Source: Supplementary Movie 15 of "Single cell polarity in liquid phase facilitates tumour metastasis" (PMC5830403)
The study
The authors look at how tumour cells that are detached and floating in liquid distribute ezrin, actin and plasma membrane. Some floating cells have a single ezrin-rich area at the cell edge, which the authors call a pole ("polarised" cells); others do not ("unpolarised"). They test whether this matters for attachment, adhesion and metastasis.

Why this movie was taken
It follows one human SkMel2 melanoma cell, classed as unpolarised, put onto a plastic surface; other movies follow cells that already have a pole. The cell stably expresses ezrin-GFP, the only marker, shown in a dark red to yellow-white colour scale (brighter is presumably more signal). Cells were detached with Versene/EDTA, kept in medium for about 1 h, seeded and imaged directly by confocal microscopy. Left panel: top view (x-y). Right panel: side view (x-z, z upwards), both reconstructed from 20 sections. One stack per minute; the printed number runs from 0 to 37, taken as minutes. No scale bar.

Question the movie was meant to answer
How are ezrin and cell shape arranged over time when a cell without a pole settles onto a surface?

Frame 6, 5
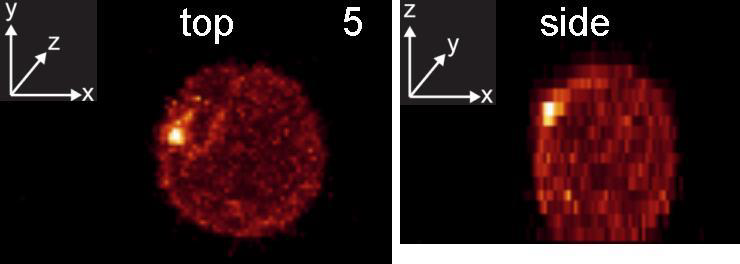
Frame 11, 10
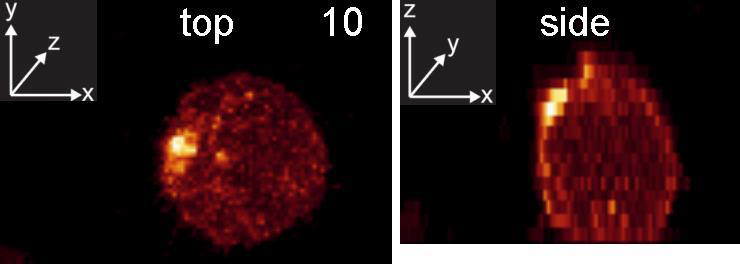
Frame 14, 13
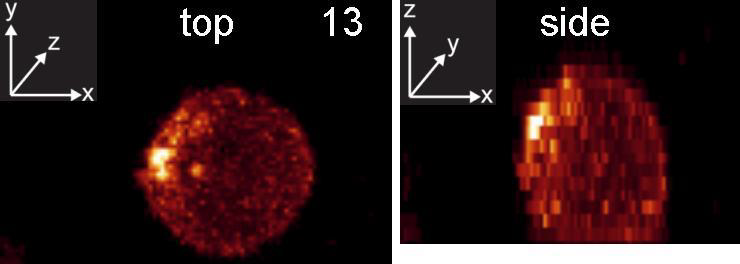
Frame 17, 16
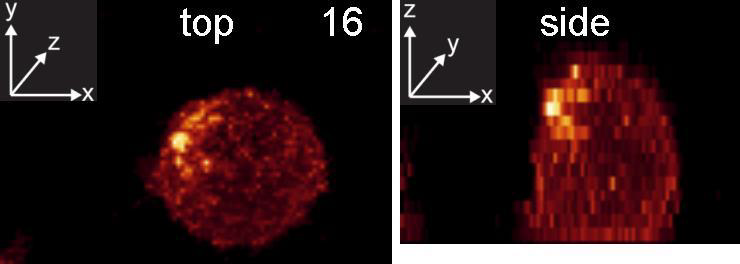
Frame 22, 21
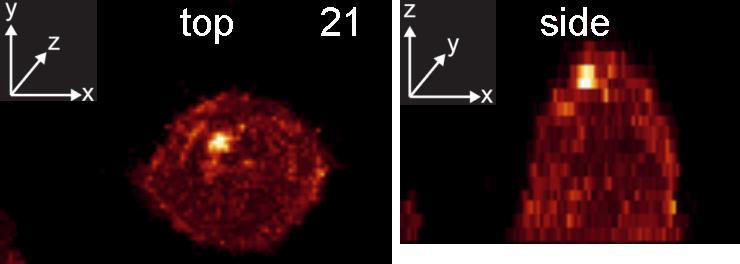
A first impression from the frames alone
The early ezrin domain marks where the first foot will form, then leaves for a position across the spreading axis. Seen: from about minute 5 to 15 the focus stays at nearly the same azimuth on one flank. A small pointed projection shows at the rim near it around minutes 11-14, at minute 13 apparently at mid-height rather than at the base. The first foot then emerges on that same side at minutes 15-16. As the foot holds and a second extension forms opposite, the focus moves over the upper cortex and by minutes 23-30 sits roughly a quarter-turn away, beside the long axis. The notes recorded the foot on the domain's side but not this predictive order. Inference: the domain, or the cortical state it reports, may bias where the cell first protrudes and so set the spreading axis, then be displaced once protrusion starts. One cell gives one coincidence, and an external cue could set both. This is the most direct testable link here between the newly made pole and attachment.

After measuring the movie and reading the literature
Ezrin spot and first foot share a side
In one settling melanoma cell the new ezrin-rich spot sat on roughly the side where the first foot later grew and then moved a quarter-turn away, but only one of four other cells in the paper's movies showed the same match, so the spot does not reliably predict where a cell will spread.

What cannot be shown comes first. The claim needs alignment in many cells that start without a pole, and an experiment that moves the spot before the foot appears. Neither exists here. Only one other unpolarised cell is on film and it does not match; of all four other testable cells, one matches.

The geometry in this cell is largely as described. A round melanoma cell gains an ezrin-rich spot within about three minutes. From minute 5 to 14 the spot stays at 169 ± 3 degrees. The first lasting extension is at about 190 degrees, with the left base outside the mid-height edge for good from minute 15. From minute 16 the spot climbs and swings, reaching 71-106 degrees for minutes 23-31 while the long axis lies at 4-7 degrees. It was on the foot's side and ended about a quarter-turn away.

The meaning is weaker. The contact was already widening on both sides, from about 90 to 132 pixels by minute 10, and the right extension follows the left by only about two minutes; at minute 15 the widest point is on the right. With two opposite ends, a match this close arises by chance about one time in five. The small pointed projection is not special, as equal spikes occur at other azimuths. Fluorescent material in the lower-left corner lies in nearly the foot's direction, but about a cell diameter away.

In Movie 14 a pole on the right flank lies within about 20 degrees of the first sheet and then moves to the top (39 by eye), though the body bulges elsewhere first. In Movie 16 the polarised cell protrudes away from its pole, and the unpolarised cell has its crescent at 40-66 degrees but first small projections at 210-225. In Movie 13 the pole is at about 160 and the extension at 0-15. Movie 13 and the polarised cell were already protruding at the start, so they are weak tests. Movie 12 has no top view.

The departure of the spot is expected. The paper states that unpolarised cells accumulate ezrin distally and counts poles moving to the top by 30 minutes; its adhesion figure measures area, not direction. Spreading endothelial cells also form an apical actin-moesin bud. No paper found links early domain position with first foot direction.

I conclude that the sequence is real in this one cell, its distal part is known, and the predictive link is unreported but most likely coincidence.

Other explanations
(a) The domain or its cortical state biases the first protrusion: about 0.08. For: stable azimuth 10 min before the foot; Movie 14. Against: 3 of 4 other cells, including the only other unpolarised one; 20-deg offset; nearly two-sided spreading.
(b) An external cue sets the side: about 0.12. For: fluorescent material enters the lower-left corner at clocks 10-11 at 198-204 deg, nearer to the foot (190) than the focus (169) is; the cell centre also moves about 30 px left between clocks 2 and 9, which could be cell or stage drift. Against: its visible part stays about 145-160 px from the cell edge, nearly a cell diameter, so there is no visible contact, though the frame cuts it off.
(c) Artefact (threshold, projection): under 0.05. Extension shows in both views; per-side values at the higher threshold are noisy.
(d) How the spot leaves, compatible with all: whole-cell or cortical rolling rather than sliding. A second dot seems to move with the spot at clocks 12-19 (by eye; peak finding in 31 lost it after 17). Unresolved.

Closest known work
Nearest opened outside the source: PMC3426669 (passages read): endothelial cells plated on vitronectin form an apical actin/moesin bud during spreading that lasts until they are flat. Same: an apical ERM-rich domain in spreading cells. Differs: nothing in the passages read on an early flank position or foot direction.
PMC5830403 (source, passages read): same relocation to the distal side; no link between pole azimuth and first foot.
PMC6744547 (review, passages read): nothing on foot direction in the passages returned.
PMC6051341 (abstract only): ezrin/moesin in monocyte pseudopods; different system.
PMC11378911 (abstract only): Rho activity is absent in protrusions and activates ERM proteins in retractions; argues against an ERM-rich site promoting protrusion, but in migrating cells.
Eight searches found no paper relating early ERM domain azimuth to first spreading direction. Left as new: only the flank position before the foot and the quarter-turn after it, in one cell.

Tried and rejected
Mid-height projection as precursor: equal spikes at other azimuths. Higher top-view threshold (90) breaks the mask, discarded. Movie 14 automatic sheet angle: tried three times; in a check the protrusion angle is pulled by the pole bulge and clocks 12 and 24 failed; in checks the mask locked on to the bright pole instead of the cell body, so all numbers for Movie 14 in those two calls are invalid (38 gave sheet angles of 81-188 deg, which would oppose the match, but the centre was wrong). Only the plain picture in 39 is used, by eye. Rolling test with the second dot: undecided. Fluorescent neighbour touching the cell: not seen.

